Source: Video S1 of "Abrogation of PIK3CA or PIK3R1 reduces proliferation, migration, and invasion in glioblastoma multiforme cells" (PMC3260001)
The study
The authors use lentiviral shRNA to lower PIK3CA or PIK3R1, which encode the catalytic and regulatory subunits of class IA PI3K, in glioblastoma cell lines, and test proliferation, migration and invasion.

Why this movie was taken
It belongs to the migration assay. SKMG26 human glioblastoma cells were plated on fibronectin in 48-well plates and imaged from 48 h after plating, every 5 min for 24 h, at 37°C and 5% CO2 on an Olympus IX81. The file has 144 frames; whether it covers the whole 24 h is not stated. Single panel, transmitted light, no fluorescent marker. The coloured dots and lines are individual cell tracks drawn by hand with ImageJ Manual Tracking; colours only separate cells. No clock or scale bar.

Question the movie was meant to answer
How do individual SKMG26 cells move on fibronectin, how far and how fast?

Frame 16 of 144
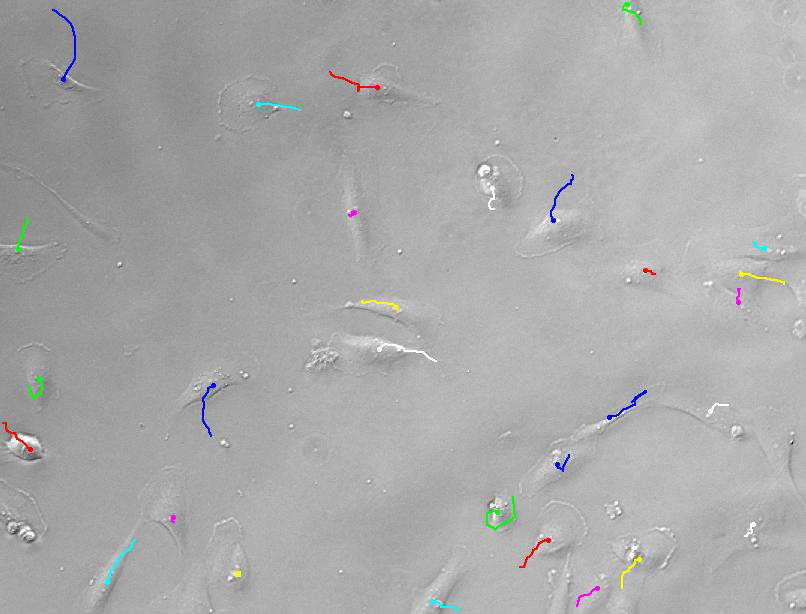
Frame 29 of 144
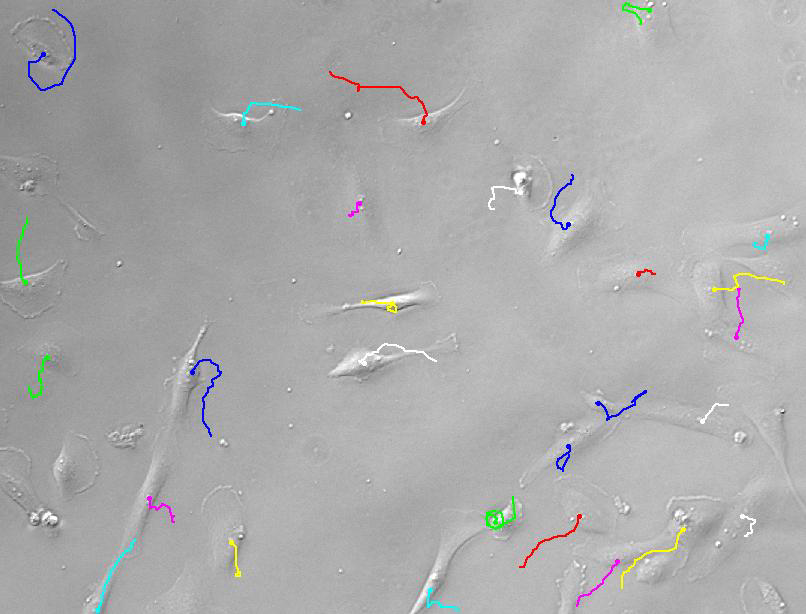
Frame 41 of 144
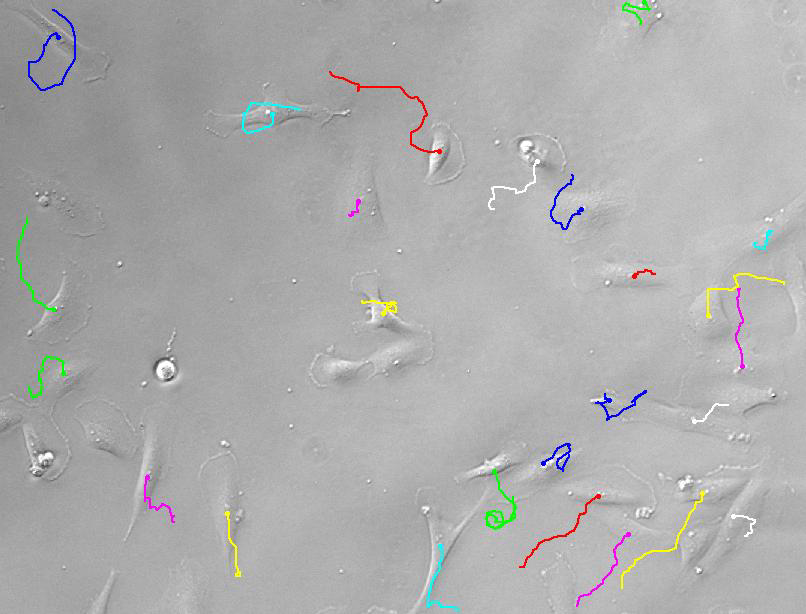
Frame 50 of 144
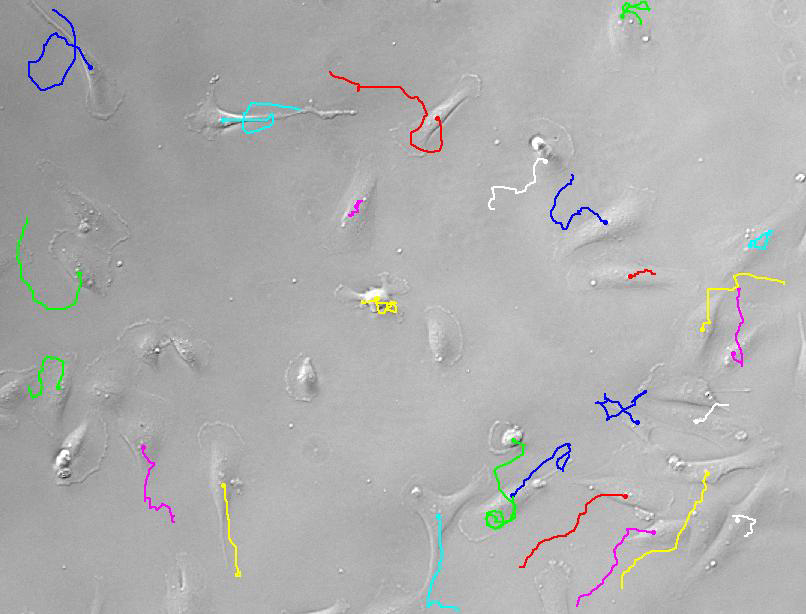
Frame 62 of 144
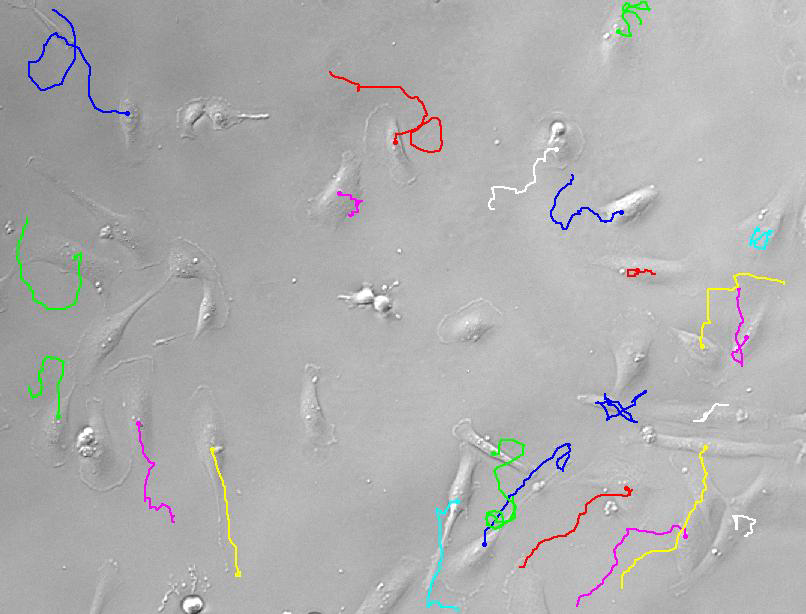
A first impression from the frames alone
Tracks surviving to the end are enriched for looped or tangled, low-net-displacement cells. Seen: the seven survivors include the left-edge cell, the granule-bearing upper cell, the tangled cell right of centre and several confined right-hand tracks. Several of the longest or straightest tracks end by division or by leaving the field. Inference: end-point distances computed from survivors would underestimate migration, through both exit of fast cells and division of motile ones. A treatment that slows the cell cycle would change this sampling, and so could mimic or mask a motility effect.

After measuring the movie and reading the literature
Uncut tracks look tangled mainly because they are longer
Seven of 29 hand-tracked glioblastoma cells are followed to the end and most others are cut at cell division, but over the same early frames no speed difference between the groups was detected, so the survivors' tangled look is probably mostly a matter of longer tracks; a modest bias is not excluded.

SKMG26 glioblastoma cells crawl on fibronectin, and each was followed by hand until the operator stopped. The first reader noticed that tracks lasting to the end look looped, and inferred that motile cells are lost, so survivors understate migration. Untested first: daughters were not tracked, and the paper's averages were not recomputed with censoring.

What is seen. Seven of 29 tracks reach frame 144. Of the other 22, 19 stop as the cell rounds or divides and three at the frame edge. The operator cuts tracks at mitosis. The survivors do include tangled paths.

Is it selection? Whole-track net displacement is similar: median 78 px for survivors, 83 for divided cells, although every value above 97 px belongs to a lost track. Survivors are less straight (0.28 against 0.41), but were followed for 144 rather than about 83 frames. Cut at frames 36, 60, 83 and 144, the same seven survivors score 0.88, 0.62, 0.48 and 0.28; at frame 83 they are not below the divided cells. In frames 1-36, speeds are 2.37 and 2.29 px/frame, and survivors are, if anything, straighter. So the refutation test comes out against the claim for speed; for persistence the difference runs the other way.

What goes against this reading. Tracks reaching frame 96 average 1.89 px/frame (n=15) against 2.42 for all 29; early speed and track end correlate at -0.33 (p=0.09). In s011 net and straightness favour the reader, on two survivors. Some long-window slowness is read-out error, unmeasured. Power in this movie is 0.44 for a 1.5-fold speed difference. Pooled over six movies z is -0.12, with power 0.91 for 1.5-fold but 0.40 for 1.25-fold. A modest bias remains possible.

Does loss differ between treatments? Tracks lost are 21/23, 42/46, 22/29, 16/19, 7/19 and 4/13 in file order, mostly by division in the first four. Yet mean speed already falls broadly in frames 1-36: 3.84, 2.90, 2.45, 1.86, 1.98 and 1.27 px/frame. Cutting at division therefore did not by itself make the speed difference between these six movies. Only 2 to 12 tracks a field remain at the end.

The paper plots 16 h velocity (Fig 6) and, in passages read, gives no rule for dividing cells. Bias in cell-based track statistics and from ignored censoring is known.

Verdict: attrition at mitosis is real; the tangled look is probably mainly track length (about 0.7). Treatment names for files and a 10 min frame interval are inferences.

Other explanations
1) Slow or confined cells are selectively kept because motile cells divide. For: Spearman -0.33 (p=0.09); 1.89 (n=15, reaching frame 96) v 2.42 px/frame (n=29); speed ratio 1.21 (CI 0.89-1.65) without shaky tracks; s011 on 2 survivors. Against: equal medians in frames 1-36, survivors straighter there if anything, pooled z about 0. A modest effect is not excluded. About 0.22.
2) Fast cells lost through the edges. For: one exiter has the largest net displacement in main (232 px). Against: only 3 of 29 exit; over six movies 17 exiters are not clearly faster (z 0.47) nor further displaced (z 0.54; medians 44 v 35 px), they start nearer the edge (48 v 115 px, z -3.94). About 0.04.
3) Condition-dependent censoring creates the knockdown effect. For: attrition differs sharply (21/23 and 42/46 lost in s011 and s012; 7/19 and 4/13 in s015 and s016), and among end survivors alone the order changes (1.95, 2.41, 2.02, 3.09, 1.96, 1.39 px/frame on n=2, 4, 7, 3, 12, 9; shaky read-out). Against: the broad fall is already there in frames 1-36 with every track counted (3.84, 2.90, 2.45, 1.86, 1.98, 1.27). About 0.04 as the cause of the effect; loss of precision is real.

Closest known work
Nearest: PMC10079262 (celltrackR; passages opened) says cell-based track statistics can introduce bias and offers step-based, staggered and subtrack metrics; same general remedy, but immune cells and no cutting at division. PMC4890426 (competing-risks analysis; passages opened) says ignoring right-censored cells, including those leaving the field, biases fate estimates; same censoring logic, for division and death times, not migration. PMC4049640 (breast cells tracked through the cell cycle; passages opened): keeps lineages and contrasts cell-based with step-based analysis; no survivor v lost test seen. PMC7927118 (CellMAPtracer; search result only): tracks migrating cells through division. PMC7044427 (GBM stem cells; passages opened): no censoring test found. Left as new: only the attrition counts for these six movies.

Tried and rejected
Read-out methods: nearest bright dot (stuck on old lines), dot-ring matching (kept for white tracks only), unexplained-pixel matching (kept). Checks returned nothing. Windows of 24, 31, 36 and 60 frames, dropping shaky tracks, excluding the main movie, and truncating survivors to each lost track's length were tried; the last leans towards further-moving lost cells (net rank 0.65, speed 0.57, straightness 0.55) but reuses the same 7 survivors and was not tested. Late-window speeds by movie are not relied on, because read-out sticks in s011 #5 and #18 and others. Automatic division/exit labels in the other movies are approximate: several s011 and s012 'D' ends are edge losses or unread heads. Not done: tracking daughters, re-tracking cells independently of the drawn dots, and recomputing Fig 6 with censoring; pixel size is not given.

